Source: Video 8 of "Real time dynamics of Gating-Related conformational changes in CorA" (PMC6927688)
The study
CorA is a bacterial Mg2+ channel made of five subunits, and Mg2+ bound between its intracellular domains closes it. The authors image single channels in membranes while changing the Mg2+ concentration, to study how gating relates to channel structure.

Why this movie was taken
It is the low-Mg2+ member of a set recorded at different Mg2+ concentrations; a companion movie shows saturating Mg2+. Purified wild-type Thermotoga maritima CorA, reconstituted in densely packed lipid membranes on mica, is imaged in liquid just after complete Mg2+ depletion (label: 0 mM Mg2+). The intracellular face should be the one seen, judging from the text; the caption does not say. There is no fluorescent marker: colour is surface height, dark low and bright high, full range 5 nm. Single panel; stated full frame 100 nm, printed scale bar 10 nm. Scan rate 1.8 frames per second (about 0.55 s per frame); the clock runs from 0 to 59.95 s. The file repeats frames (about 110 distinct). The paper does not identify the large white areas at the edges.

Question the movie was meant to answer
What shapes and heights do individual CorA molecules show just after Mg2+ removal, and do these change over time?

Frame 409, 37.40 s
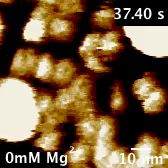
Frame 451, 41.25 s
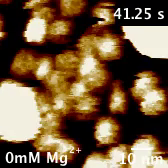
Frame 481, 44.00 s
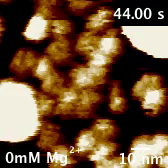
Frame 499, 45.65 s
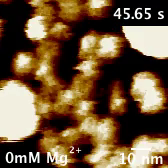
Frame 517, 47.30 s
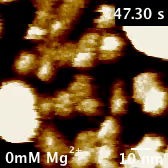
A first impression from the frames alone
A long-quiet CorA ring starts to flicker between a broad low form and a narrow raised form. Seen: this channel is a low ring or low broad top through 36.30 s. From 36.85 s it repeatedly becomes compact and tall (43.45, 45.65-47.30, 48.40, 50.05-51.70 and 55.55 s), then returns to low, with clear rings at 52.80-53.35 s. It stays at its site, and its width at half height falls from about 11 to 8 nm as it rises. Neighbours at the same scan level mostly do not follow. Inference: this looks like a change of kinetic mode in one channel, with slow loss of a last bound Mg2+, a lipid or mica contact, or a passing disturbance as possible causes. The onset falls in the same scan as a field-wide break, so the cause is uncertain. Neither form reports pore state.

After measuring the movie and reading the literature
One quiet channel starts flickering after field-wide jump
In one movie, one magnesium channel that looked low in all 67 earlier images then flips repeatedly between low and raised shapes, but the change begins at a jump affecting most of the image, and flicker of this general kind is the source paper's main result.

What could not be tested comes first. The cause of the onset, Mg2+ occupancy, tip force and pore state cannot be read from this file, and the claim rests on one channel and one onset.

CorA closes when Mg2+ is bound between its intracellular domains. After Mg2+ removal the paper finds channels fluctuating between a low flower and raised forms. The first reader picked one channel in Video 8 that seemed to go from quiet to flickering.

The pixels bear this out. In a box on the ring, 67 of 67 distinct frames up to 36.30 s are low. From 36.85 s peak height passes 4.2 nominal nm in 11 of 43 frames, and never before. A low frame is followed by a non-low one in 10 of 18 cases after the onset and 0 of 66 before. The forms differ by about 1.8 nm. The most compact raised frames measure 8.3-9.4 nm against 11.4 nm when low, but some raised frames stay broad and many late ones are intermediate.

Is it local? At 11 of 12 later jumps the adjacent object changes by at most 0.33. Against this, it fell with the site at one jump and rose with it at the onset, it is partly saturated, and three of four reference objects vary more after the break.

The onset coincides with the strongest break in the movie. The left body gains a quarter in area, and the lower-right edge shifts about 10 pixels, while the upper-right body stays put. Upper rows of that scan match later frames and most lower rows earlier ones, with a mixed edge test, so I claim neither a cut nor a within-scan event. Sharpness is unchanged, and the left body was nearly as large at 0-19 s without flicker, which weakens a tip explanation. A spontaneous mode change cannot be inferred.

In Video 4, 10 of 72 quiet grid points later become active and 62 do not. Video 7 at 10 mM Mg2+ has about 1% excursions later, but 5.3% at its start, so it is a poor control. Videos 5 and 6 were only sampled by eye.

The paper plots the same kind of behaviour: Fig 3a follows a channel mostly low for 14 min that then switches repeatedly, though with longer dwells than here. Fig 4 shows compact raised shapes, and the Video 8 caption says most molecules constantly switch. Fig 2 and the author response image were not opened. Active and inactive protomers are known in GltPh; my searches found no CorA mode analysis.

Verdict: a real flicker of a reported kind, at one site, with a confounded onset. What is left as new is only that onset.

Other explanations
1. Spontaneous late loss of Mg2+, coinciding with the break by chance: about 12%. For: expected under depletion. Against: onset falls in the strongest of the tested boundaries. Mg2+ occupancy cannot be seen.
2. A different molecule, or a changed neighbour or lipid contact: about 10%. For: packing rearranged; low form broader afterwards (10.1 -> 11.4 nm). Against: site within 1 nm, a ring returns.
3. Tip or display artefact producing the flicker: about 5%. For: left body grows and low form broadens; 36.85-39.05 s unusually bright; one jump (55.55->56.10) shared with two references. Against: 11 of 12 later jumps not shared by the adjacent object; fine-detail contrast unchanged across the break (0.265 -> 0.267), and the left body was nearly as large at 0-19 s (1688 pixels) without flicker.
4. True long-lived kinetic modes of one channel: about 3%. For: exits 0/66 against 10/18. Against: one switch only, at a disturbance.

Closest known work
PMC6927688 (opened, the source) is nearest: same channel and low-to-elevated switching, quiet-then-active trace in Fig 3a; differs in time scale (minutes, dwells of tens of seconds). What is left as new is only this one site's sudden onset at a field-wide break. PMC7538599 (opened, passages): GltPh protomers either active or inactive by HS-AFM, no interchange seen, and it cites smFRET rests and bursts; different protein. PMC8865849 (opened, passages): CorA scattering and NMR; disputes large Mg2+-dependent average changes, no single-molecule traces. PMC6162275 (opened, passages): ligand-driven change in SthK by HS-AFM, no mode onset in those passages. PMC7496922 (not opened, abstract): HS-AFM imaging can disturb weak interactions.

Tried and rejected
Centroid tracking was pulled to the bright neighbour and the left body; replaced by a fixed box. A plain clip splice was my first reading; the row test is mixed, so neither a splice nor a within-scan event is claimed. Tip blunting is not claimed: sharpness did not change. Video 7 as a clean negative control was dropped because of its first sixth. Tests that the claim needs and that cannot be run on this file: raw heights levelled on unclipped background, tip force log, undisturbed recordings of many fixed channels.

